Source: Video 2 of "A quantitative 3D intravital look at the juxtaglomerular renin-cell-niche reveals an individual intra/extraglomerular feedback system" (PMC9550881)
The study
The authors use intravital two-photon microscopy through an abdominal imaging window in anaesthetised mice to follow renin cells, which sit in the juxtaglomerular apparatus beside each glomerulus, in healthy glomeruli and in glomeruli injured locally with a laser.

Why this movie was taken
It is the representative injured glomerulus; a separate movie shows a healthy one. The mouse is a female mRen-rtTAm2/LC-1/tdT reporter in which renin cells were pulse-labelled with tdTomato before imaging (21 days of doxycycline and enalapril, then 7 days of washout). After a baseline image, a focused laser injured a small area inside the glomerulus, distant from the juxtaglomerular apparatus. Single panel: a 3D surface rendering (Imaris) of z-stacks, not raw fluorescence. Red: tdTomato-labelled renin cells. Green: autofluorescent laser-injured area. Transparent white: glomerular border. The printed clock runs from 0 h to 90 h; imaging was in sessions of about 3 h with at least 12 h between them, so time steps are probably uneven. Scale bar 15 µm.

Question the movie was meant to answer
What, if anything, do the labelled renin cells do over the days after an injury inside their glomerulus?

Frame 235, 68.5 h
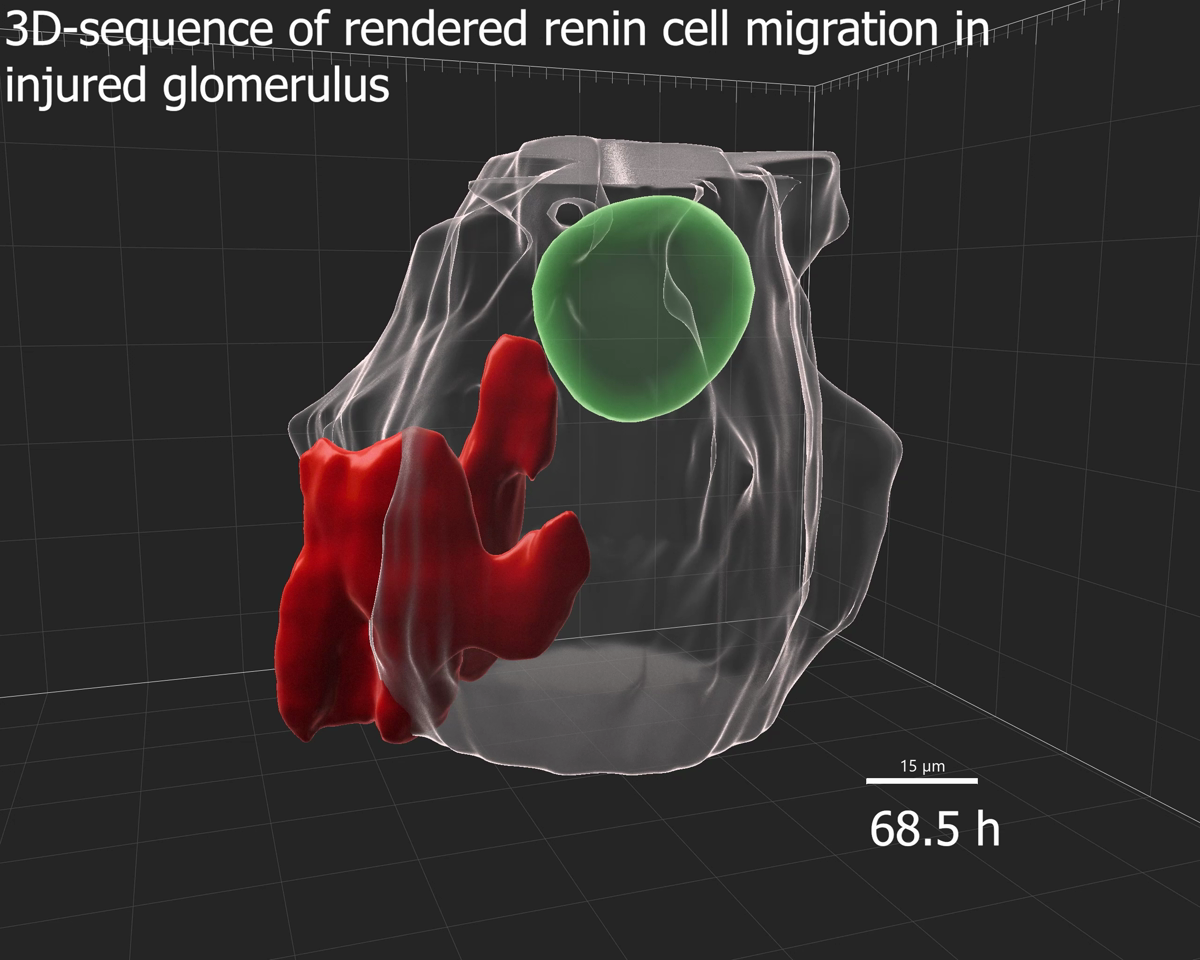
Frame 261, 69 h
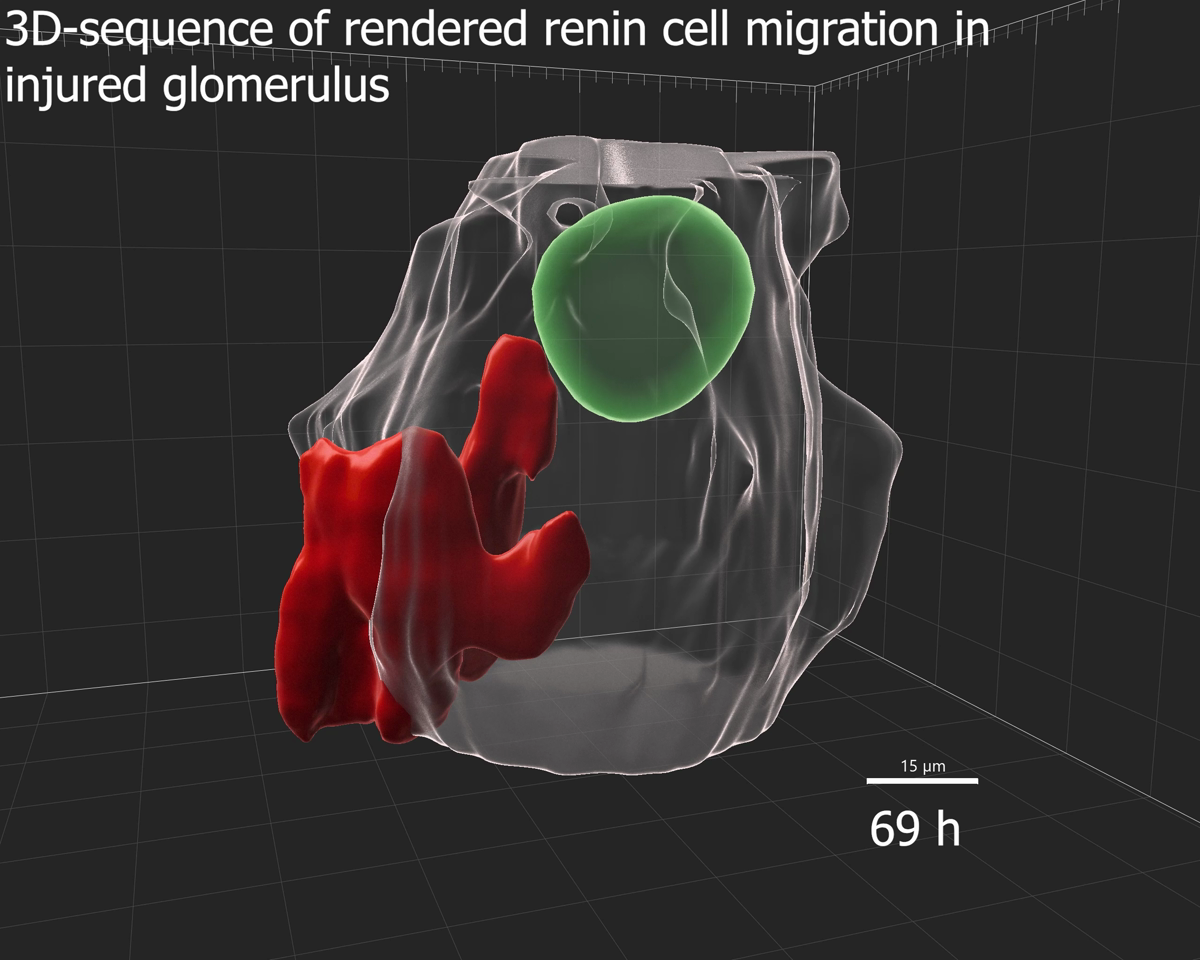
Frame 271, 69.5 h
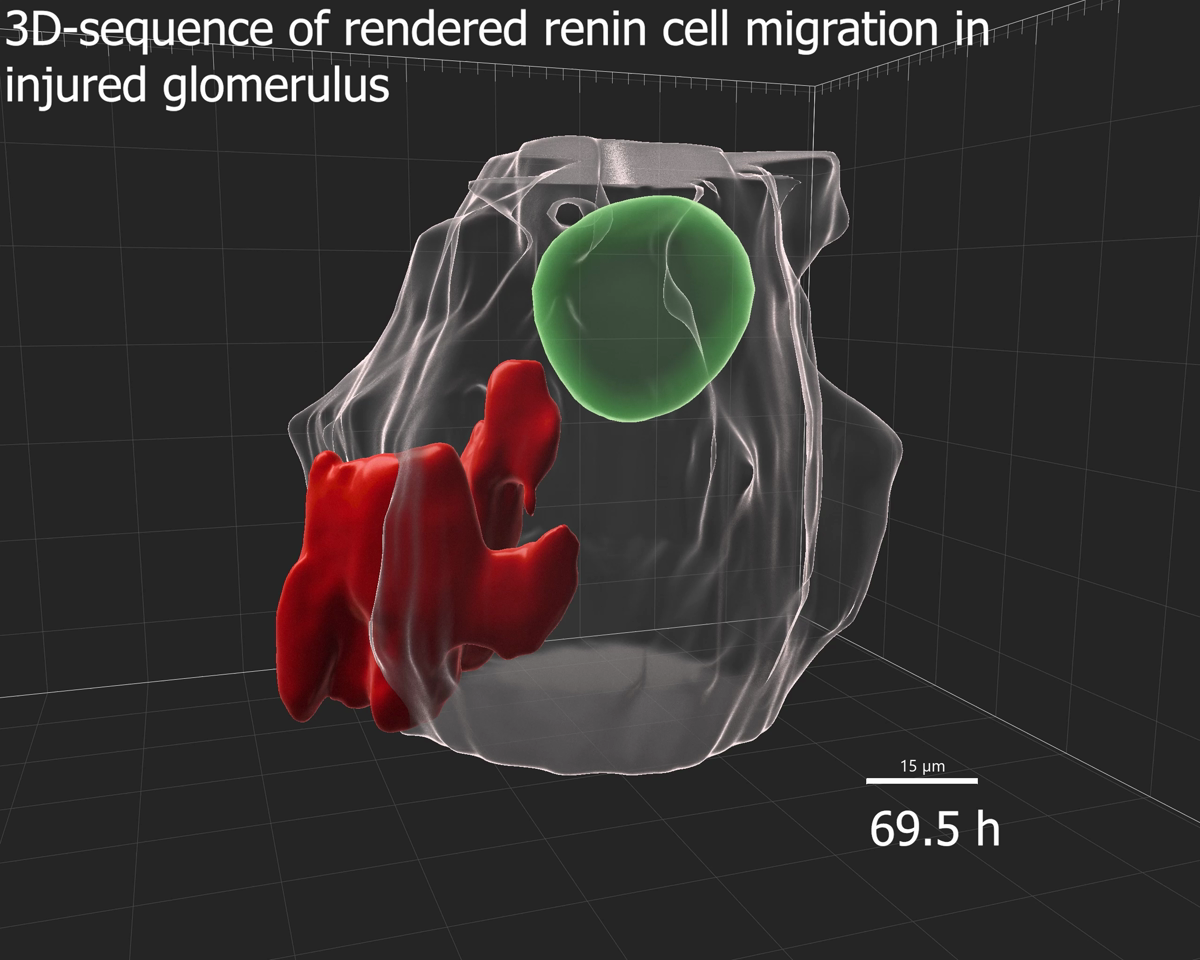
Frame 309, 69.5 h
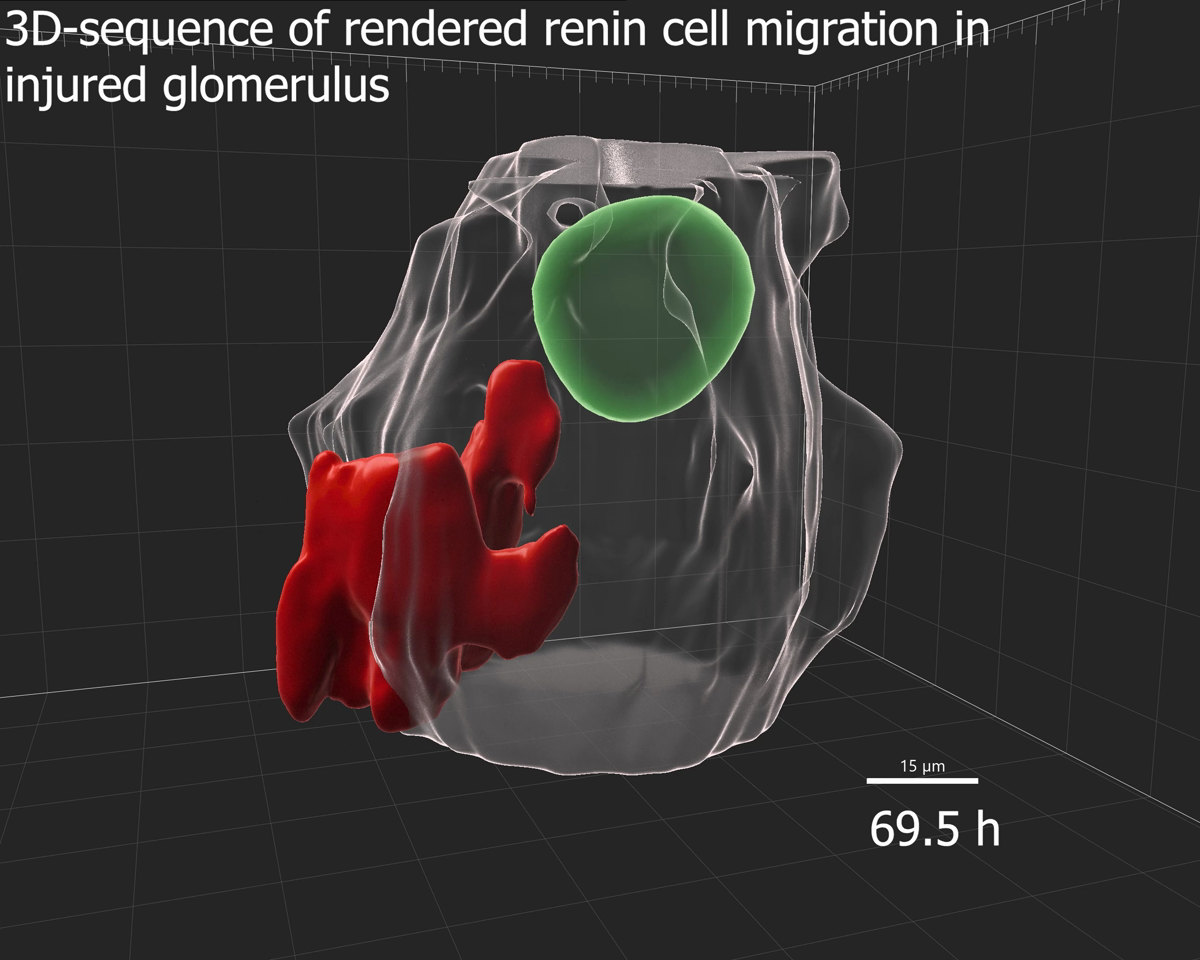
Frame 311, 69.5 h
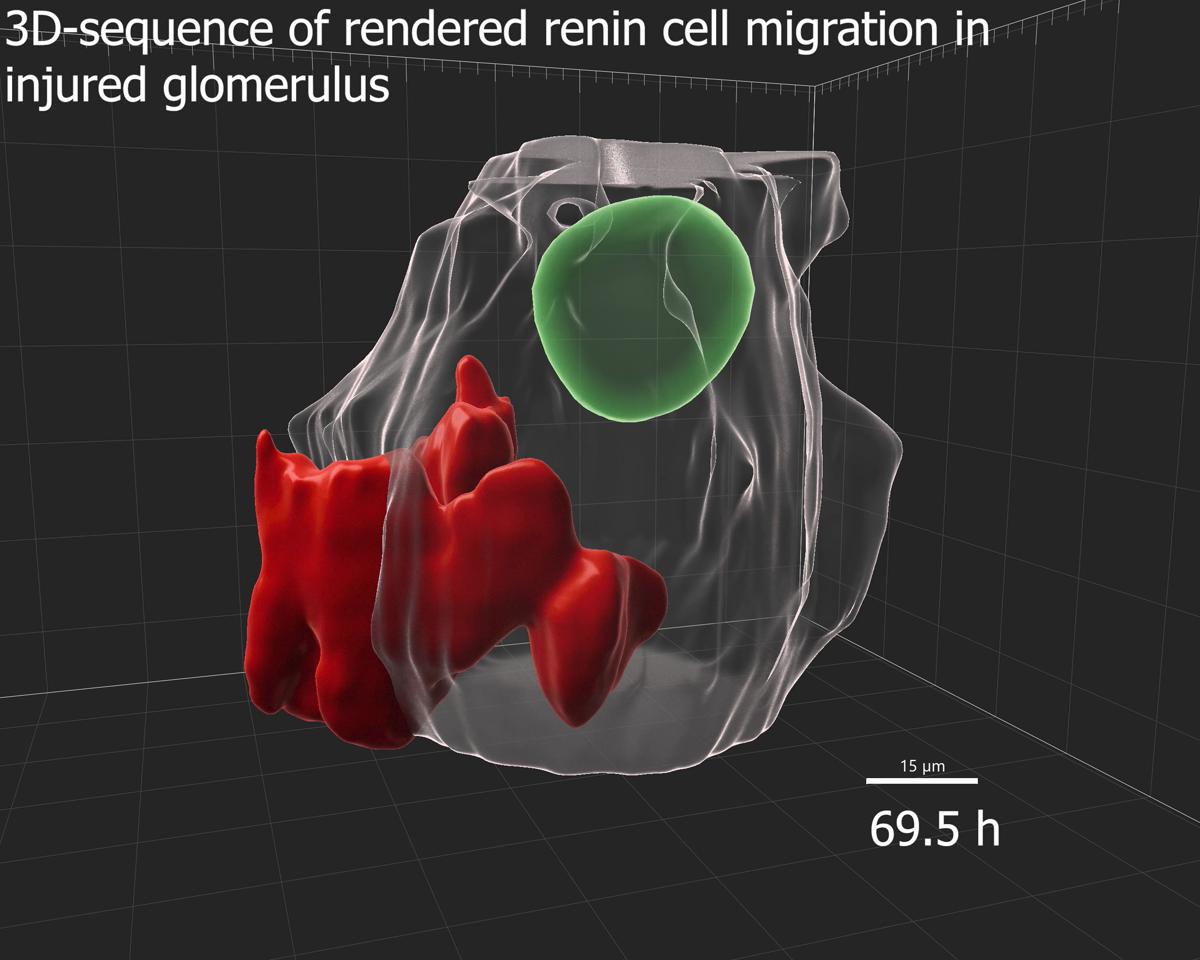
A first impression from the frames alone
The late branched structure partly reoccupies ground that labelled cells already held 20 h earlier. Frames: the branched structure was absent from the volume just before it (frames 311-339). Its body and upper arm, however, overlap much of the inner half of the footprint occupied by the broad column head at about 69 h. Only the second arm, roughly 6 µm beyond that footprint, is clearly new ground. Inference: this may be a return along a remembered path, or a cell that never left, was missed in one volume and was then redetected in a branched form. The second reading weakens the idea of a fresh 17 µm outgrowth and makes wound-margin occupation older than it looks. Projection alone cannot show that the two structures share the same depth.

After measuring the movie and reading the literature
Late branch overlaps ground held a day earlier
In one laser-injured mouse kidney filter, a branched shape of labelled renin cells that appears at the wound at 89-90 hours covers, in projection, a little over half the same ground as a column drawn there at about 69 hours, but such re-covering is just as common in a healthy filter and the movie cannot say whether cells came back or were simply not drawn once.

Renin cells sit outside the glomerulus and can send processes into it after injury. The question is whether the branched red structure on the wound at 89-90 h is new outgrowth or lies where labelled cells had already been. The evidence is one event in one injured glomerulus. The tests that would decide it (raw voxels, tissue registration, cell identity) cannot be run on rendered surfaces, and the control that could be run came out against anything special.

The observation holds. A column comes within 0.1-1.3 µm of the lesion, in projection, in three of three settled volumes from 68.5 to 69.5 h. In the next volume the gap is 7 µm; at 89-90 h the branch overlaps the lesion outline. Of the branch, 58-59 % falls inside the earlier footprint, and 58-63 % across thresholds. The second arm extends about 6 µm beyond. So labelled cells were drawn beside the wound about 20 h before the branch appears.

That overlap is ordinary. In the healthy movie, 7 of 16 newly red patches lie at least 58 % on ground held earlier, median 50 %; the branch scores 59 %. The source paper describes reversible protrusions in healthy glomeruli.

What happened at 70 h is uncertain. The volume is not dim: red area rises by a third while the head vanishes, and a narrower peak stands beside the lost head. Withdrawal followed by re-extension, or replacement by a neighbour, is my preferred reading at about 45 %.

A missed or misplaced structure is nearly as likely (about 35 %). The healthy movie loses over a quarter of its red area for one volume and regains three quarters of it. In the injured movie, frames 193-194 show a lobe that then vanishes until the 70 h volume. Around the head, 89 h resembles 69.5 h more than 70 h. Against this, the outer mass at 70 h agrees with 89 h.

Depth is the third concern (about 20 %). Fig. 3 top view confirms an empty patch at 70 h and a filled one at 90 h, but by eye offsets the likely 69 h finger from the branch by about 5 µm, with partial overlap.

The paper prints these states without commenting on the loss and return. Multicolour tracing (PMC5362207) could approach identity. Footprint memory is known in vitro (PMC8257581); nothing here tests it.

Conclusion: overlap is real in projection and wound-margin occupation is older than the branch. Return, replacement and redetection cannot be separated, and a remembered path is unsupported. Its value is as a caution against reading the last branch as wholly fresh outgrowth.

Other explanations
1. Structure missed, or volume misplaced or mis-segmented (about 35 %).
For: in the healthy movie one volume loses about 36,000 of 127,000 px with a clean cut-off and regains 74 %. In the main movie, frames 193-194 are a two-frame extra volume with a large lower lobe absent from frames 195-309, yet 80 % of it is red at 70 h. In the window around the head, 89 h resembles 69.5 h (IoU 0.58) more than it resembles the adjacent 70 h (0.36). Arch and hook under the column at 69.5 h resemble those under the branch. Moving the branch 36 px left and 36 px down (about 7 µm) puts 91 % inside the 69.5 h outline, though that outline is large.
Against: 70 h gains red overall, and its outer mass agrees with 89 h (IoU 0.92), so it is not obviously a bad volume.

2. Different process at a different depth, overlap mainly in projection (about 20 %).
For: Fig. 3 top view, by eye, puts the likely 69 h finger and the 90 h branch about 5 µm apart with partial overlap at best.
Against: some overlap remains, and matching the movie's column to that finger is uncertain; perspective uncorrected.

3. Drift. The rendered border does not move (shift 0), but it is a fixed surface and cannot test tissue registration. No single shift of the outer mass explains 69.5 to 70 h (best IoU 0.71 against 0.70 unshifted).

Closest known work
Nearest: PMC9550881 (opened, source). Same glomerulus; reports migration to the lesion, and reversible protrusions in healthy glomeruli. Left as new: only the observation that one wound-side process in one injured glomerulus is present, absent, then partly re-covered.
PMC5362207 (opened, passages): serial intravital imaging of Confetti renin-lineage cells after podocyte loss; movement from arteriole into tuft, imaged every 3 days, identity not absolutely certain by the authors' own account. Has the multicolour labelling missing here; no wound retreat and return in the passages read.
PMC8257581 (opened, passages): cells on micropatterns leave long-lived footprints that draw them back to visited ground. Same idea as a remembered path, but in vitro with tracked cells.
PMC9338909 (opened, passages): review of renin-cell plasticity and migration; no process dynamics in the passages read.

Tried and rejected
Placement null: 169 positions of the branch shape touching the 70 h surface give a mean 11 % overlap with 69 h, and 0.6 % reach 55 %. Not used: positions are not independent and most lie outside the lesion-side corridor. The healthy-movie control is the fairer test and removes the apparent excess. Its volumes were chosen by hand from the transition list, and healthy patches are mostly boundary fluctuation of one bulky mass, so it is not a perfect match.
Uniform dimming at 70 h: rejected, red area rises.
Occlusion at 70 h: rejected by Fig. 3 top view.
Rigid shift of the outer mass: not supported.
First lobe test failed on an index and was redone.
Exact 3D overlap from Fig. 3: not measurable at printed resolution.

